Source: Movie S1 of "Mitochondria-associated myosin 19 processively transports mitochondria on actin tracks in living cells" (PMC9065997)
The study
The authors examine the motor behaviour of human myosin 19 (HM19), an actin-based motor found with mitochondria, using single-molecule fluorescence microscopy in living cells, on detergent-extracted (demembraned) cells and on single actin filaments.

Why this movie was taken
It tests a mitochondria-containing preparation on cellular actin. A heavy mitochondrial fraction (HMF) was prepared from HEK293T cells overexpressing Halo-tagged full-length HM19 with an added leucine zipper to force dimers. The Halo tag was stained with R110 Direct ligand, so bright spots report labelled HM19 on the HMF. The HMF was added to demembraned U2OS cells with 1 mM ATP and imaged by TIRF microscopy at 5 fps; replay is 2X. The file opens with a title card; the same field with coloured TrackMate trajectories (computed overlay, not fluorescence) is inserted at the end. The legend says a time line is at the bottom. No scale is stated for the movie, and cell outlines and actin are not labelled.

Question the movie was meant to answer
How do the labelled spots behave over time on demembraned cells in the presence of ATP?

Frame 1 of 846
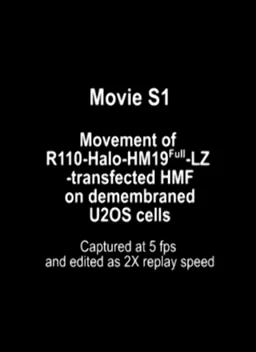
Myosin 19 is an actin motor that anchors to the mitochondrial outer membrane through its tail, where other work finds that Miro proteins help hold it. Its head binds actin, hydrolyses ATP and swings its lever; earlier studies report movement toward the filament's plus (barbed) end. The native motor is thought to be monomeric, so one head could drop its cargo off the track between strokes. The leucine zipper used here pairs two heads, which could let one hold actin while the other steps, and several motors on one organelle could have a similar effect.

The track is the cytoskeleton of U2OS cells stripped of membrane by detergent, which should keep actin bundles and networks near their native arrangement and polarity while washing out soluble factors. ATP at 1 mM should let bound heads detach and cycle rather than lock in rigor. The test is whether HM19-bearing material stays bound, drifts by diffusion or travels directionally along cellular actin. R110 marks the motor, so a spot need not be an intact mitochondrion.

No biological state is visible yet: this frame is a title card. Its word "movement" is the authors' description, still to be checked against the spots themselves.

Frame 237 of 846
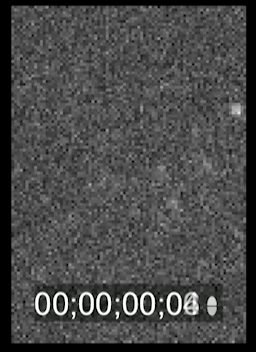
HM19-bearing material is now within the thin TIRF layer where the demembraned cytoskeleton lies, but no transport can be read yet. One compact, bright R110 spot stands out near the edge of the field and was absent as the recording faded in, when even dim spots could be made out. It has therefore probably just come down from solution or in from the side; whether a head has caught actin or the particle is only passing through will show in how long it stays.

Its strength suggests many labelled motors on one particle, such as a mitochondrion or fragment, or an aggregate. Two much fainter patches keep nearly the same place across these first moments, as weakly labelled or slightly higher material held on the cytoskeleton would, though they barely rise above the noise. With 1 mM ATP, stepping heads should shift bound particles over seconds, and the clock has run only a fraction of one.

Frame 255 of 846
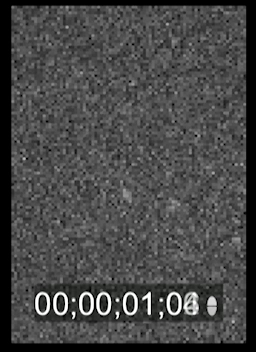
HM19-bearing material is mostly making brief visits to the demembraned cytoskeleton, with no directed run yet. The bright particle near the edge of the field is gone by the next image, about 0.2 s later, so it probably diffused through the TIRF layer, or bound too briefly for its heads to carry it. Processive motion would have left it nearby along a track.

Of the faint patches, one now looks genuinely held. It brightens over the first half second, dims almost to the noise, yet stays detectable at essentially the same site for the whole second by the clock. One particle tethered to actin and bobbing in the steep evanescent field could do this, as could repeated binding at a favourable site; ATP-driven detachment of heads would allow either. Its fixed position argues against sustained stepping so far. A second patch flickers at another fixed site, too close to the noise to read further. Another weak spot has appeared beside the held one, probably a new arrival, too recent to show whether it will move.

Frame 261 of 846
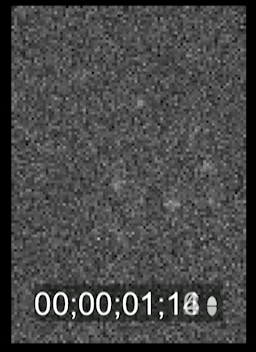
The HM19-bearing particles are now behaving differently from one another, but none is yet moving as a stepping motor would. Of the two weak spots lying side by side, one keeps its site, as a particle tethered to the cytoskeleton would. The other, if it is the same particle, has moved about one and a half spot-widths within a single image interval, roughly 0.2 s by the clock, and then barely shifts. Stage drift would have carried both together, so this is a real difference between them. A single jump followed by rest fits a diffusive hop, release and rebinding nearby, or a different particle landing, better than a series of steps; a run needs several shifts in the same direction.

Two other faint spots have appeared. One holds roughly its place over successive images, consistent with brief binding to actin, and the other is too new to judge. More motor-bearing material is reaching the track, but directed transport is still unproven.

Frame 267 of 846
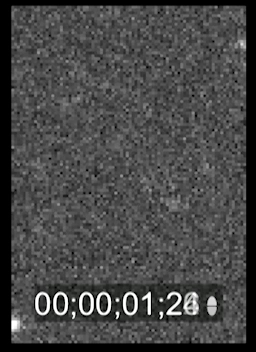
Binding to the cytoskeleton still looks short-lived, but one HM19-bearing particle may now be held. A bright particle has appeared at the corner of the field and keeps its place, slightly brighter, across the last two samples. Its strength probably reflects many labelled motors, and several heads sharing actin could hold it while others detach with ATP. The interval is too short, and the particle too close to the edge, to tell a pause from the start of a run.

Another spot appears near the opposite edge, and a brighter one then lies well beyond it. If this is one particle, it crossed roughly a fifth of the field's width in about 0.2 s by the clock, so diffusion or a second arrival is likelier than stepping.

Among the faint spots, one fades and returns near its earlier site, again fitting tethering or rebinding, while two others are lost. The earlier possible displacement has not grown into a traceable run.

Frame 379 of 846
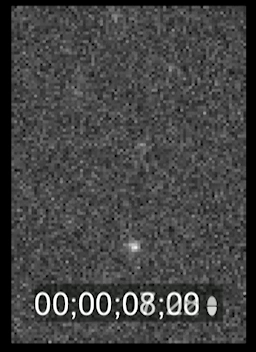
One HM19-bearing particle now stays on the cytoskeleton and creeps along it, the best candidate so far for motor-driven movement. It shows faintly from about 6 s by the clock, then brightly, and over the last second shifts by a little more than half its own width, mostly toward the same side. That is well beyond the scatter of held particles. Two-headed motors, or several motors sharing actin, could produce this by keeping one head bound while others step with ATP; a loose tether or slow diffusion remain possible over so short a path. Its brightness rises and falls without loss, as small height changes in the evanescent field might cause.

Binding without transport is also clear. The corner particle held for a little over a second before it was lost. Two others farther off then kept their sites for about two and a half seconds each while flickering, as tethered or stalled particles would. They show that the stage was steady up to the last second, although neither lasts through it to serve as a reference. Other particles visible early in that second fade or leave within it, which fits release or bobbing away from the surface.

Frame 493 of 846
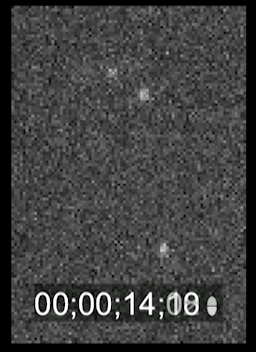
The particle that had been creeping on the cytoskeleton is being carried steadily along a line, very probably by HM19 on actin, the strongest sign of transport so far. Over about six seconds by the clock it moves roughly three and a half of its own widths, nearly straight, at about half a width per second. Its R110 signal falls to less than half midway, then recovers, but a spot can be followed throughout, so it is most likely one particle. Steady progress fits heads stepping under ATP while at least one partner holds the filament; diffusion should wander back and forth. In other work, groups of myosin 19 on one cargo make long processive runs [PMC9929473].

Its neighbours rule out stage drift. One bright particle beside its path stays put for over two seconds, and another holds elsewhere for more than three. A third rests, shifts about one width within a second or so, and rests again before it is lost: a short run or a rebinding hop. Of three particles that later dwell together, one creeps most of a width, in a different direction, before dropping from view, while the others shift little. Differently oriented filaments or loose tethers could explain this.

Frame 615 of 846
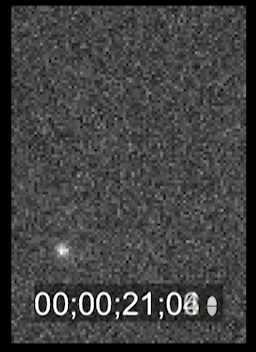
The transported HM19-bearing particle slows, brightens and then leaves the cytoskeleton, while a new particle is held without being carried. For about five seconds after the last note the moving particle keeps advancing, but its pace falls to less than half. As it slows, it roughly doubles in brightness and its centre shifts about half a width to one side. It may have come closer to the surface at a filament crossing or end, where opposing heads could stall it, or a second labelled particle may have joined it. Nothing here tells these apart. It then vanishes near its brightest, within about 0.3 s, which fits release of the whole particle better than gradual bleaching.

The new arrival appears far from it about a second before that loss and stays at one site for about 2.4 s by the clock with no measurable shift, its R110 signal dimming and recovering. The carried particle moved about half a width per second earlier, so a comparable run would have been obvious. Several heads sharing actin could anchor it, and so could inactive heads or attachment to something other than actin. With 1 mM ATP, lasting rigor of working heads is unlikely. Elsewhere a few particles dwell for a second or more and are lost; others are momentary.

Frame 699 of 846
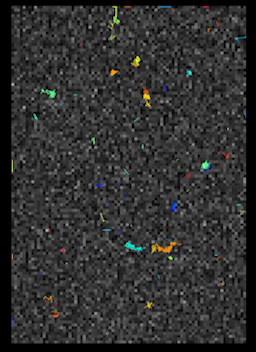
The held particle is lost just after the last note, and only faint or brief visitors remain before the recording stops. The accumulated tracks then suggest that HM19-bearing material usually touches the cytoskeleton briefly or stays tethered, and only occasionally travels. This is a still image with a computed overlay, so the bare field between marks does not mean bound motors were lost.

Most paths are short dashes, as expected from brief visits, though chance links between noisy spots would look alike. Several are compact tangles, fitting particles held on actin and jiggling about one site. One tangle overlays tracks in different codes at a site that held particles in separate episodes. The firmly held particle matches only a tiny mark, supporting no transport.

Two dense, elongated paths stand out, nearly end to end along a gentle curve. Both lie on the route of the one transported particle: the shorter, about two spot-widths, covers its early advance, and the longer, about three, its later one. The gap between them is where it had dimmed, so the tracker probably split a single run along what may be one actin bundle. The recording gives the order that the tracks lack: it moved from the shorter path to the longer. Without visible actin, its track and polarity remain unknown.

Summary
HM19 couples mitochondrial material to actin. Its tail anchors to the outer membrane, where other work implicates Miro, and its heads bind actin and step using ATP. Paired heads, or several motors on one particle, could keep hold of actin while others detach.

Early on (about 0-2 s by the movie clock), most R110-HM19 particles touched the demembraned cytoskeleton briefly and left, while one weak particle flickered at one site for about 2.5 s. From about 3 to 7 s other particles stayed fixed for a second or more. From about 6 s one particle stayed bound and began to creep. It could be followed to about 19.5 s, travelling about five of its own widths along a nearly straight path, first at about half a width per second, then more slowly as it brightened and shifted sideways. It then vanished abruptly. Neighbours stayed put or shifted in other directions meanwhile, and another particle was held for about 2.4 s until about 21 s. The computed tracks show many short visits, several compact tangles and two elongated paths, both on this particle's route.

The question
The movie answers this largely. With ATP, HM19-bearing particles behave differently from one another: most visit briefly (frames 237-267), some stay at one site for seconds (frames 307-361, 391-451 and 573-615), and one clearly travels (frames 343-585, supported by the tracks in frame 699). It advanced in every successive interval of about 0.8 s, which random diffusion would hardly produce, and stationary neighbours exclude stage drift. The run is therefore directed, and stepping by HM19 is its most likely cause. The movie does not prove that cause: no ATP-free or motor-dead control is shown, actin is not visible, and no scale gives absolute speed. Six new images pass per clock second against the stated 5 fps, so rates could be off by about a fifth. One long run does not show how common transport is, and R110 does not prove that each particle is a mitochondrion.

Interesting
1. One site held particles in separate episodes (about 0-2.5, 4.5-7 and 8.7-12 s), and the overlay piles compact tracks there. It may be a favourable actin site that rebinds motors, or one tethered particle bobbing out of the TIRF layer. Confidence is moderate that the site recurs, low on cause; label actin and compare repeat visits with randomised positions.

2. The two elongated paths are most likely one particle tracked twice, split where it dimmed. The dimming may be height change in the evanescent field. Confidence is high for the single run, low for the cause of dimming; label actin and its polarity, and reconnect tracks across gaps.

3. The travelling particle slowed, roughly doubled in brightness and left within about 0.3 s, while other long-bound particles never advanced. A filament end or crossing, a second particle joining, opposing filament polarity, inactive heads or non-actin attachment could explain these differences. Confidence is high that the behaviours differ, low on cause. Calibrate R110 brightness against motor number, co-label the mitochondrial membrane, vary ATP, and compare motor-dead and unzippered HM19.

